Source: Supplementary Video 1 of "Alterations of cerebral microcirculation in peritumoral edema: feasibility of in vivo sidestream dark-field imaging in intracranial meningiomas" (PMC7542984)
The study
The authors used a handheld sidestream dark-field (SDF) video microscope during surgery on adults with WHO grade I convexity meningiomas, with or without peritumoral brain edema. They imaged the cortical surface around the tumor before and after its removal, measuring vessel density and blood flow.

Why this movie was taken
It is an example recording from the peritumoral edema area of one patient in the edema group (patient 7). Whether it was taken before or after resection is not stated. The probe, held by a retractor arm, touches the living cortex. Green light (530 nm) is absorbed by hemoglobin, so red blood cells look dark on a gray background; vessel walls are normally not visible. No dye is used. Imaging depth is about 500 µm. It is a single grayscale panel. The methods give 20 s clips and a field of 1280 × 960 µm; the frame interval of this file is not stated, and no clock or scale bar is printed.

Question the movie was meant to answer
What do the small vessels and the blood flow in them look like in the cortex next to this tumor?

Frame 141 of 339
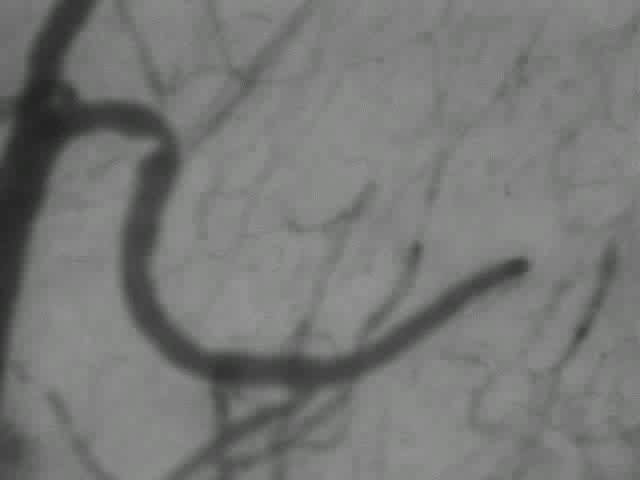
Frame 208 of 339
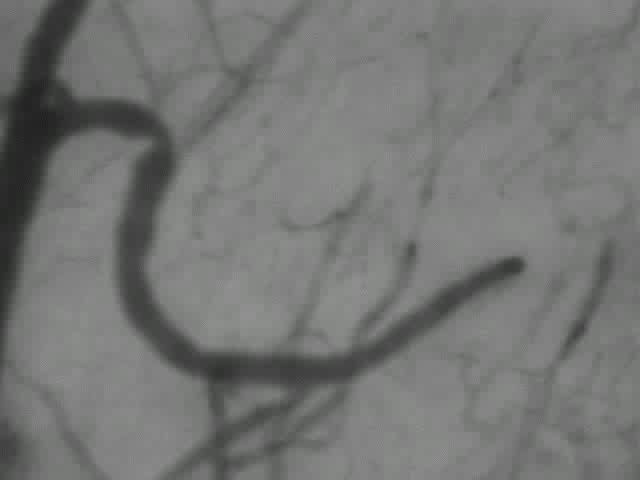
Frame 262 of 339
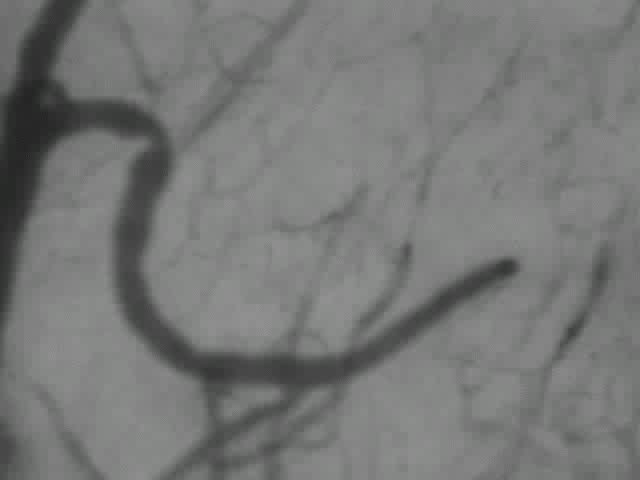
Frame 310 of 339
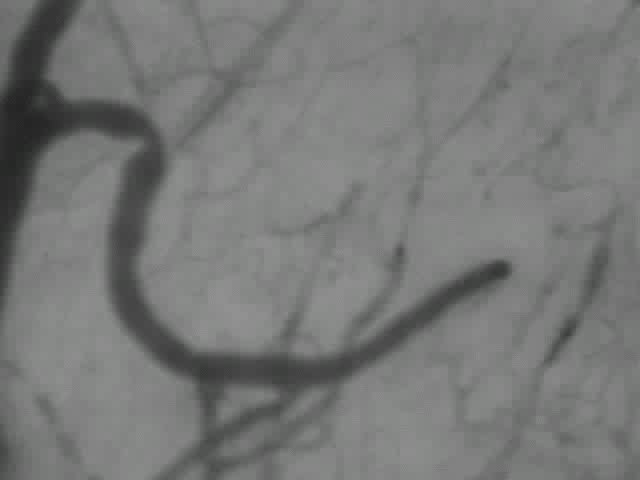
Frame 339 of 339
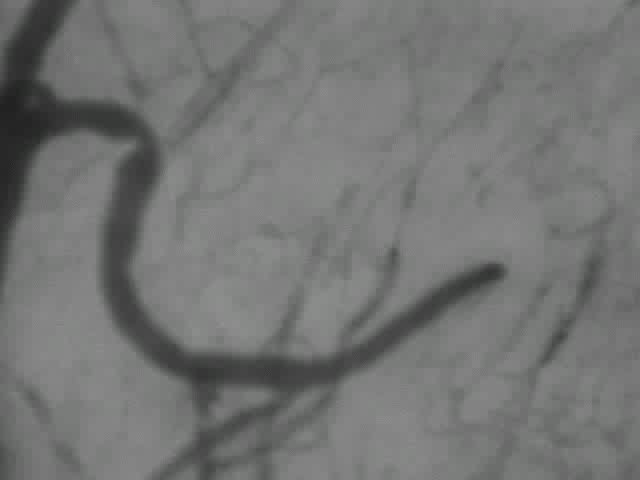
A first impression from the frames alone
One small vessel slows stepwise to a near-standstill while its neighbours keep flowing. Seen (earlier notes): pale gaps leave the fixed dark segment at about 9 µm per frame until about frame 145, about half that by frame 208, about 3 by frame 262 and near zero after frame 290, if the full field is shown. The thin vessel beside the trunk still passes gaps and the vessel stays filled, so a density score would count it as perfused. Inference: a rising downstream resistance, a shrinking pressure difference between connected paths, or slow probe loading on a low-pressure venule. The gradual decline fits the last two better than a sudden plug. It would also mean that late and early parts of one clip give different flow scores.

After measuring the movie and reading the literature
One tiny brain vessel nearly stops during filming
In one recording of the human brain surface beside a tumour, blood in one small vessel segment slows from about 5 pixels per frame to near zero by the end, while the two neighbouring vessels that could be measured keep flowing.

The cause cannot be tested here: there is one clip of one patient, with no force record, no contact release and no repeat. What can be tested is the slowing itself.

Beyond the blunt end of the winding branch lies a short dark segment where pale plasma gaps travel upward between columns of red cells. In a stabilised kymograph along its axis the streaks flatten. Outside two early stalls, speed is about 4-5 pixels per frame up to frame 145, 2-2.75 between about 157 and 240, 1.25-1.5 by 265 and 0.5 by 290. After frame 300 the visible streaks stand still. That end point is weaker: injected motion was recovered at early contrast but missed at a quarter of it, and late texture is fainter.

Two corrections apply. The fall is a bend, not steps. And it is not one-way: near-stalls around frames 31-48 and 62-86 recovered. Of 55 short windows, 11 are near-still, two of them early.

The slowing is local among what could be measured: 2 of 2 neighbours with usable late streaks still flow, at 3.5 and 9-14.5 pixels per frame. The first also faltered at about frames 80-120. Other small vessels were variable or unreadable, so "its neighbours" should be read as these two.

A short stretch joining the segment to the vessel below changes direction. It runs toward the segment in frames 1-24 and away in 174-234 and 300-339, in all 30 parameter sets, with no such signal on six off-vessel paths. A second estimator could not fix the sign. If blood were being shared differently at a branch, the two should be linked. In slow samples the stretch flowed away in 5 of 9 and toward in none, but the time-course link is not significant (p=0.11; detrended 0.21). Redistribution is therefore my preferred inference, not a demonstrated mechanism.

Probe loading is nearly as likely. Consensus guidance says pressure can be focal and can make venular flow sluggish, absent, alternating or backward, and the source admits the risk. Speed did not follow drift rate, and the vessel did not visibly narrow, but neither measures pressure. That it is a venule is also assumed.

The source uses this clip as its example of "sluggish", meaning continuous but very slow, and reports group means. It does not describe change within the clip. By its rule, "intermittent" needs no flow for half the sequence, so this vessel would still count as perfused. Flow fluctuation at branches and brief stalls are known in mouse cortex. This is a measured single case of a known kind, useful as a scoring caution.

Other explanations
1. Slow or focal probe loading on a low-pressure vessel, 35% as main cause. For: contact probe; source admits pressure artefact; consensus says pressure can be focal and make venular flow sluggish, absent, alternating or backward, which also fits the direction change; slower flow goes with later lateral position (rho -0.51, p=0.006). Against: drift rate does not predict speed (rho -0.18, p=0.36); lower-left flow does not decline; no visible narrowing (width about 14-15 px). Force not recorded, and drift is not pressure.
2. Rising downstream resistance or partial plug, 12%. For: the thin continuation above the segment also slowed, from about 10.75 px/frame (frames 181-276) to 0.75-1.25 (277-336). Against: that stretch is faint and often hits the estimator's limit; no plug seen; early stalls recovered.
3. Image artefact, 5%, mainly for the last 40 frames, where weak texture could hide motion. Against for the main decline: stable sharpness and smooth streaks across keyframes.
4. Systemic pressure fall, 3%. Against: two measured neighbours keep speed; pressure was not available.

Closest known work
Nearest: PMC2556744 (opened at passages). Same: pressure under a contact microscope can make venular flow sluggish, absent, alternating or backward, even focally. Differs: consensus guidance, mainly tongue, no measured time course. Left as new: a measured within-clip time course in one human cortical vessel with an adjoining direction change, n=1.
PMC2915944 (opened at passages): force at which sublingual venules slow or stop, 0.25 N without stabiliser. Differs: imposed force, tongue.
PMC6750893 (opened at passages): flow fluctuation and negatively correlated outflows at divergent bifurcations. Differs: mouse cortex and simulation, capillary scale.
PMC12340613 (opened at passages): brief, repeated single-capillary stalls in mouse cortex. Differs: species, capillaries, oxygen readout.
PMC13681361 (not opened; search abstract only): review of capillary stalling after brain injury.

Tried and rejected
Coupling between slowdown and adjoining direction: not significant (p=0.11; detrended 0.21). Speed against drift rate: none. Speed of segment against lower-left vessel: none (rho -0.08). Streak counts for a second tributary above: inconclusive. Positive control by injected motion: passes at early contrast, fails at a quarter of it. Off-vessel negative control for the direction change: passes. Top-left, top-diagonal and upper faint vessels: no usable streaks. Pulsation of the lower feed not interpreted because its spacing is near the 24-frame keyframe interval. Contact release, force and a repeat clip cannot be run.

